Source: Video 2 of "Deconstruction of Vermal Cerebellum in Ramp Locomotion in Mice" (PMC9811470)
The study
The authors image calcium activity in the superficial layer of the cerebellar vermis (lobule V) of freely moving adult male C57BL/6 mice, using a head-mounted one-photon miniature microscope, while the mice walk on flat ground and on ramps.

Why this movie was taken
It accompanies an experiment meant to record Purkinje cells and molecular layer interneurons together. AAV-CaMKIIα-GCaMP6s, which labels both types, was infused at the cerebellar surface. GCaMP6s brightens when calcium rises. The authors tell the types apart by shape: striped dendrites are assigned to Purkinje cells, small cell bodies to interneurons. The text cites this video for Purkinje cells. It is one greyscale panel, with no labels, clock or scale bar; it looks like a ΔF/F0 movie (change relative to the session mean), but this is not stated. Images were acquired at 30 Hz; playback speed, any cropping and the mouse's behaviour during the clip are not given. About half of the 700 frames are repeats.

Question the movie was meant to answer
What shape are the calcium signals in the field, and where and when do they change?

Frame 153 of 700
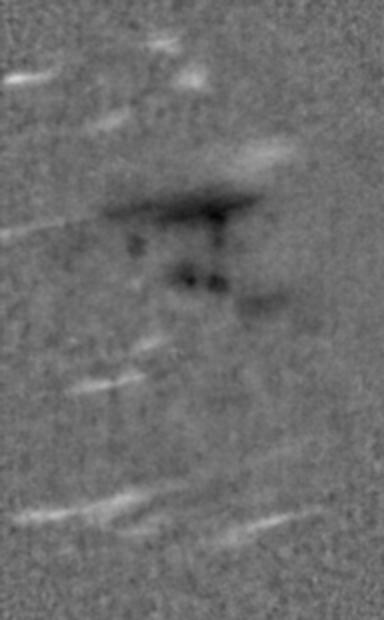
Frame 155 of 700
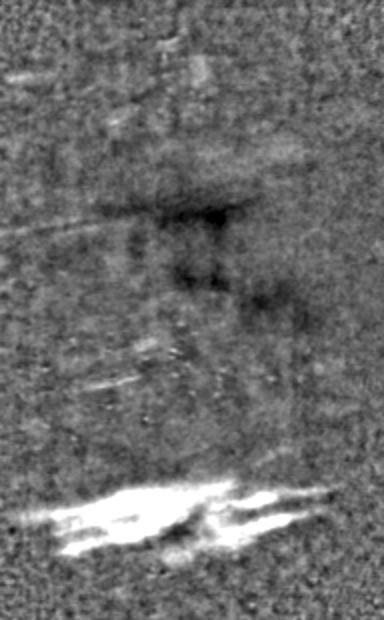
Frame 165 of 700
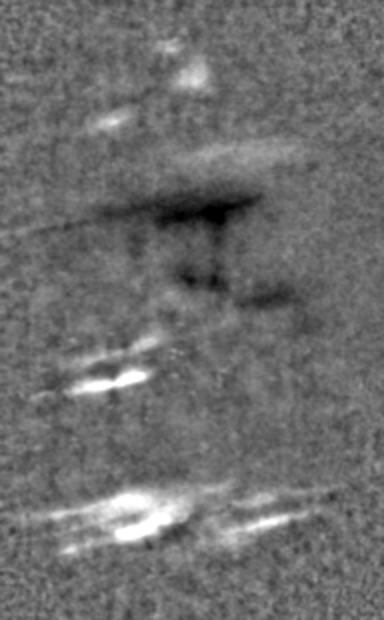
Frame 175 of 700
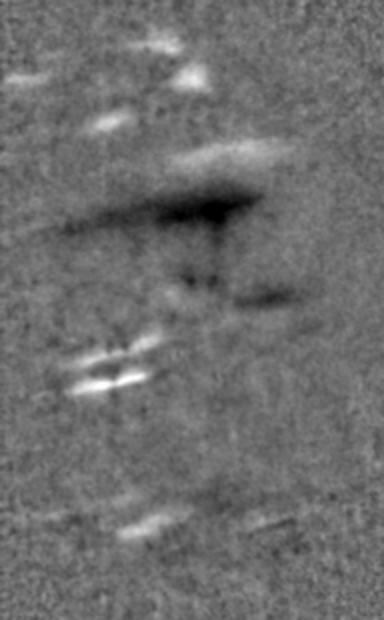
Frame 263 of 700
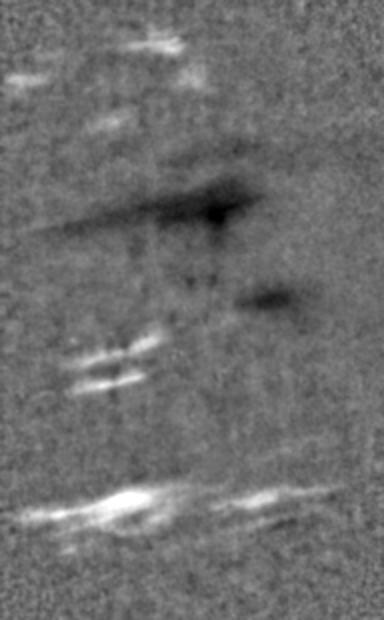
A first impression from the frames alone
The pair's lower dendrite tends to jump during or after cluster bursts, with variable delay. Frames: the cluster saturates at 155 while the pair's lower member is thin and weak. That member is clearly brighter at 160 and 165 as the cluster fades. The order recurs at 263 then 280, and at 559 then 579. At 659 and 699 both groups are bright together. The earlier trace count found such a jump within about 20 frames after eight of nine abrupt cluster rises, roughly twice the number expected from shifted traces, though this depends on the threshold. Known: olivary coupling can synchronise climbing fibres within a microzone. Inference: two neighbouring microzones may receive partly shared or staggered olivary drive, rather than one fixed sequence.

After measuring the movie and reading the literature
Purkinje dendrite's calcium jumps sometimes follow neighbouring cluster's bursts
In one short clip of a mouse cerebellum, one nerve-cell branch brightened soon after four of five clear flashes of a neighbouring group, but it also brightened just as often without them, and five flashes are too few to show that the two are linked.

Purkinje dendrites form stripes that brighten when climbing fibres fire. The first reader saw one dendrite, the lower of a pair, jump after bursts in a cluster below it. No independent movie, clock, behaviour or electrical recording exists to test this, and the association is unstable.

The jumps themselves are real. Subtracting successive retained frames isolates a rise with exactly that dendrite's shape at 159, 273, 565, 583, 611 and 697, while most of the cluster is flat or falling. At 157-159 the dendrite gains 40 grey levels while the cluster drops by 5. This is not light spilling over, nor field drift.

Of seven abrupt cluster rises, those at 23 and 31 appear and collapse within one or two retained frames with field-wide changes, unlike calcium decay. Of the remaining five, four are followed by a dendrite event within 20 file frames (lags 4, 10, 20 and 4); 537 is not. Chance predicts 1.2 to 3.1 depending on event threshold, with p from 0.03 to 0.44. Removing signal shared with the cluster, neighbouring structures and background leaves 4/5 after (p=0.034) and 0/5 before. Restoring the two transients gives 4/7, p=0.086. Moving bursts locally, to preserve slow modulation, gives p=0.03 at the strict threshold for wide jitter, 0.09 for narrow jitter, and 0.15-0.20 with all seven. Four of eight strict events lack a preceding cluster rise; at 655 both rise together. 'Eight of nine' is not a stable figure.

The largest burst, at 155, is the most compromised: background texture grows 2.6-fold and the upper dendrite and top patches climb afterwards. Saturation hides events near 300-400.

Video 3 turns out to be the same recording at the same frames (background r=0.94 at zero lag), displayed for interneurons. That field is high around 280-400, when the cluster is low, and low near 560-700, when single jumps are most frequent. Figs S9-S10 show opposite interneuron and PC modulation on the ramp. Shared state is therefore plausible (inference), though the wide-jitter result speaks against it as the whole account.

The paper uses this video only for dendrite shape; Figs 8 and S8-S10 plot no pairwise timing. Nearest known: distance-dependent dendritic co-activation in awake lobule IV/V (PMC3411825). Only the possible delayed order is left as new.

Conclusion: real, separate dendritic events; a suggestive ordering in 4 of 5 bursts in one clip; olivary and microzone causes untested. Probably ordinary, loosely co-modulated firing.

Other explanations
1. A true loose lag between the two groups (partly shared or staggered olivary drive), about 25%. For: after/before asymmetry and strict-threshold jitter at +-60 and +-120. Against: fails at 2-3 MAD with five rises, fails at 4 MAD with all seven, weakens without 155; n=5; olivary or microzone cause untested.
2. Recovery from a shared display, background or movement disturbance imitates a delayed rise, about 10% as the whole account. For: at 155 background texture rises 2.6-fold and the upper dendrite and top patches also climb during 155-171. Against: at 159 the lower dendrite rises by 40 while the cluster falls by 5; 273, 565 and 697 occur without such a disturbance.
3. Optical or filter crosstalk from the cluster, about 5%. Against: jumps occur while the cluster decays and survive regression. Whether the movie was rebuilt from PCA-ICA components cannot be told: its singular spectrum resembles that of Video 1.

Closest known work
Nearest: PMC3411825 (opened): Purkinje dendrites in lobule IV/V of awake mice; about 1.15 Hz events at rest, co-activation falling with mediolateral distance (half-decay 12 um at rest, 39 um in locomotion), little discrete clustering. Same: vermal dendrites, near-neighbour co-activation. Differs: head-fixed, 28 Hz, correlation of event trains rather than a lagged pair. Left as new: only the possible delayed, one-way order between a cluster and one dendrite of another group, which rests on 4 of 5 bursts.
PMC6518203 (opened): sagittal climbing-fibre bands in vermis V-VI; a late band-restricted response with onset varying between ROIs and animals (35-90 ms), and spontaneous band events. Same: bands with variable delay. Differs: anaesthetised, evoked, probably much faster (this clip has no clock).
PMC10531405 (opened): Crus II climbing-fibre components; its introduction states synchrony is high within compartments but not across. Differs: region, task, 10 ms synchrony.
PMC9170046 (opened) and PMC3518933 (opened): synchrony commentary and review; no matching lag in the text read.
PMC3747314 (abstract only): microzone complex-spike synchrony in GluD2 knockout.

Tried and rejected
Whole-field motion as the cause of the jumps: shift sd below about 0.2 px. Pure display gain: background texture changes shape at 155 (r=0.52 with 153, -0.04 between 333 and 155) and the dark area did not scale with it. Dividing by background sd: rejected for that reason. Low-rank PCA-ICA reconstruction: the control movie gave a similar spectrum, so uninformative. A link between lower-dendrite jumps and the right-hand diffuse patch, suggested by difference images: r=0.12, below the best shifted value 0.16. Slow shared modulation as a complete account: not established, since the +-60 and +-120 jitter leaves p about 0.03 at strict thresholds. No correction was made for the many thresholds and windows tried. A check crashed part way and a check was truncated; a check repeats the truncated tests.

